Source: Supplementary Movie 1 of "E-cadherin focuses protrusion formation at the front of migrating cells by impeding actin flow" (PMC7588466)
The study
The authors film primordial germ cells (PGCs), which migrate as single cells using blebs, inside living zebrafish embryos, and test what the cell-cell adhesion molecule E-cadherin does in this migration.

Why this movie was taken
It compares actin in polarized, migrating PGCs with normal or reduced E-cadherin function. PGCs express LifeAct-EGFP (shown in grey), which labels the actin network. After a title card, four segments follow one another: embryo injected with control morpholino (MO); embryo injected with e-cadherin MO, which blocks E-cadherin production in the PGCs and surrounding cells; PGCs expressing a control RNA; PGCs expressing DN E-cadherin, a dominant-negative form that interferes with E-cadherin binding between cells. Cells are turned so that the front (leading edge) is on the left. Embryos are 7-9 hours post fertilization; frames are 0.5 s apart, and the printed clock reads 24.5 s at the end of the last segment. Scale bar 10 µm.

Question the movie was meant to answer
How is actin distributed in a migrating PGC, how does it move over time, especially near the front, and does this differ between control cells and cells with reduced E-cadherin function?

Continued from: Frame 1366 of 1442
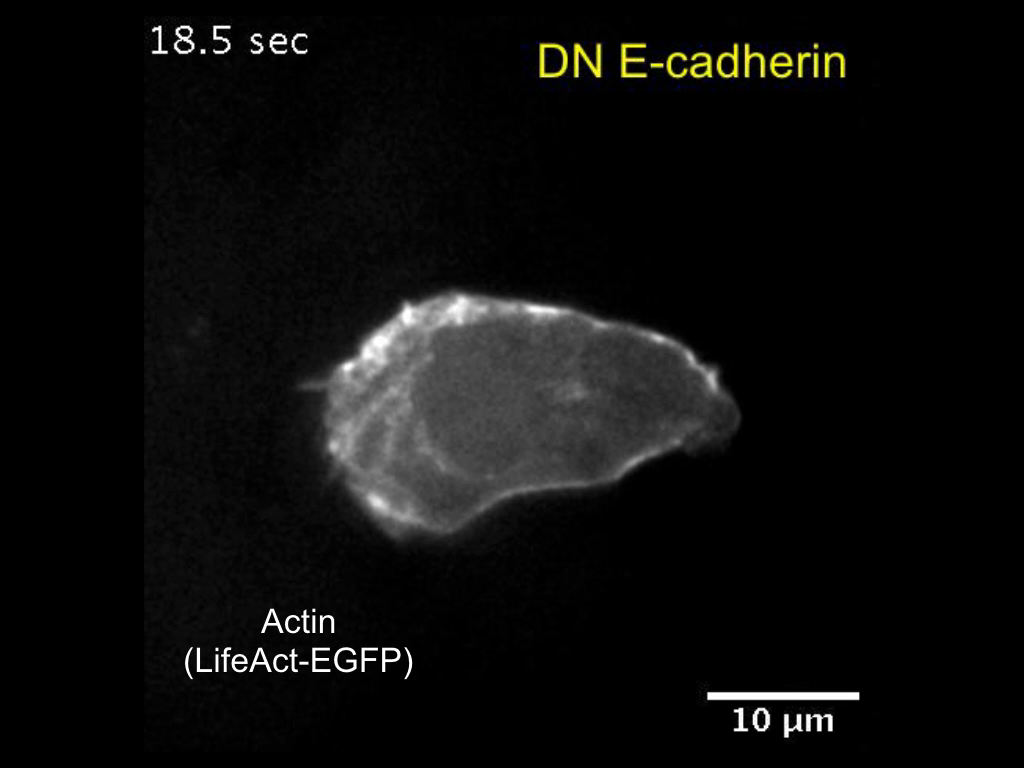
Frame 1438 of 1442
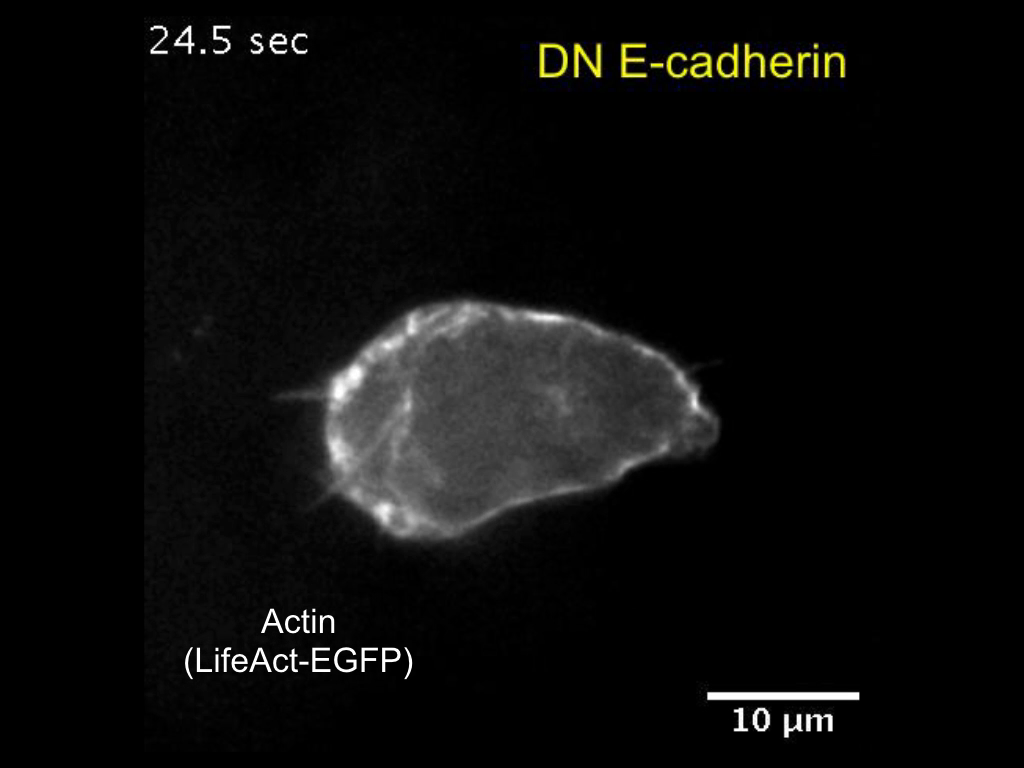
The dominant-negative E-cadherin germ cell is retracting its rear faster: the rear tip comes forward about 1.4 µm in 6 s while the leading edge stays put, so the cell shortens. The weakly lined knob shrinks and gains a LifeAct-positive rim, suggesting that reassembled cortex contracts there. A thin spike beside it by about 22.5 s could be a retraction fibre.

At the front, the spike lengthens by about 1.5 µm, and a second extends in line with an internal bundle. The loose flank mesh thins while actin concentrates around the tip, probably through disassembly and renewed assembly. A clump at the former bleb slides rearward about half a micrometre and opens into a ring, whereas the mid-body spot shifts forward as it disperses, modestly supporting retrograde flow at about 4 µm per minute.

Across these four cells, front-rich actin and inward flow survive reduced E-cadherin function. Other work finds that losing E-cadherin adhesion speeds retrograde flow and makes the front less focused (PMC10110502, PMC8260996). The depleted cell fits: its actin flowed about three times faster than its control's while it did not advance. This dominant-negative cell does not flow faster than its control and moves nearly 2 µm forward, so the pair gives no support by itself.

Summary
Zebrafish germ cells, each followed for 24.5 s, keep LifeAct-labelled actin concentrated at the front while rebuilding it continuously. From earlier work, contraction drives blebs, a new cortex then assembles beneath the bulged membrane, and rearward actin flow needs external grip to move the cell.

The control-MO cell thickened its front cortex and moved about 1.5 µm forward, mostly in the first 13 s; a deep strand slid back about 0.9 µm over those 13 s and a front patch about 1 µm after them. The E-cadherin-depleted cell bulged forward by 11-15 s, filled the bulges with actin by about 19.5 s, drew older cortex rearward and raised a side bleb at 23-24.5 s, but advanced hardly at all. The control-RNA cell inflated a flank bleb from about 3 s, lined it with cortex during the mid-teens and shifted about 1 µm forward and 2 µm toward that side. A small protrusion opened at the opposite side of its front by about 24 s. The dominant-negative cell lined its initial lobe with actin and retracted its rear from 15 s, faster after 18 s, moving nearly 2 µm forward in all. Embryo drift could contribute to these displacements.

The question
The movie answers partly. All four cells enrich actin at the front and keep a thinner cortex elsewhere (frames 154, 484, 814, 1144), so this polarity does not require normal E-cadherin function. Actin forms bands, patches and strands that turn over within seconds and move rearward. Typical rearward speed near the front was 0-3 µm per minute in the control-MO cell, 6 rising to 10 in the depleted cell (598-778), 5-7 in the control-RNA cell, with single spots at 10-15 (940-1084), and 2-4 in the dominant-negative cell. The MO pair therefore fits E-cadherin acting as friction on the flow, as reported from larger samples (PMC8260996, PMC10110502): with less of it, actin slips back faster and the cell does not advance. The RNA pair does not show this. With one cell per condition, neither result is a test, and traction was not measured.

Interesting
First, the cells repeatedly show an actin arc between the front and the smooth body. In the paper's companion film with a membrane marker, a control cell shows such strands at the base of membrane bulges, which supports old bleb cortex as one origin. In the control-RNA cell, however, a flowing spot joins the arc, and the nucleus may shape it. The arc is clear; the share of each origin is not. Membrane and nuclear markers imaged with LifeAct in three dimensions would separate these.

Second, the depleted cell carries a flank spike about 9 µm long that kinks and fades, and the dominant-negative cell extends frontal spikes. A control cell in the companion film also extends actin spikes from its front, so I doubt that spikes by themselves mark weak adhesion. Counting them in many cells, with labelled neighbours, would test it.

Third, front and rear seem uncoupled, and blebs may steer: the control-RNA cell extends its front and shifts toward its side bleb while its rear stalls, whereas the dominant-negative cell retracts its rear while its leading edge stays put. Migration may alternate between these phases. My confidence is low to moderate over 24.5 s; minutes-long imaging with a myosin reporter and labelled neighbours to remove embryo drift, plus local myosin inhibition at the rear, could test it.

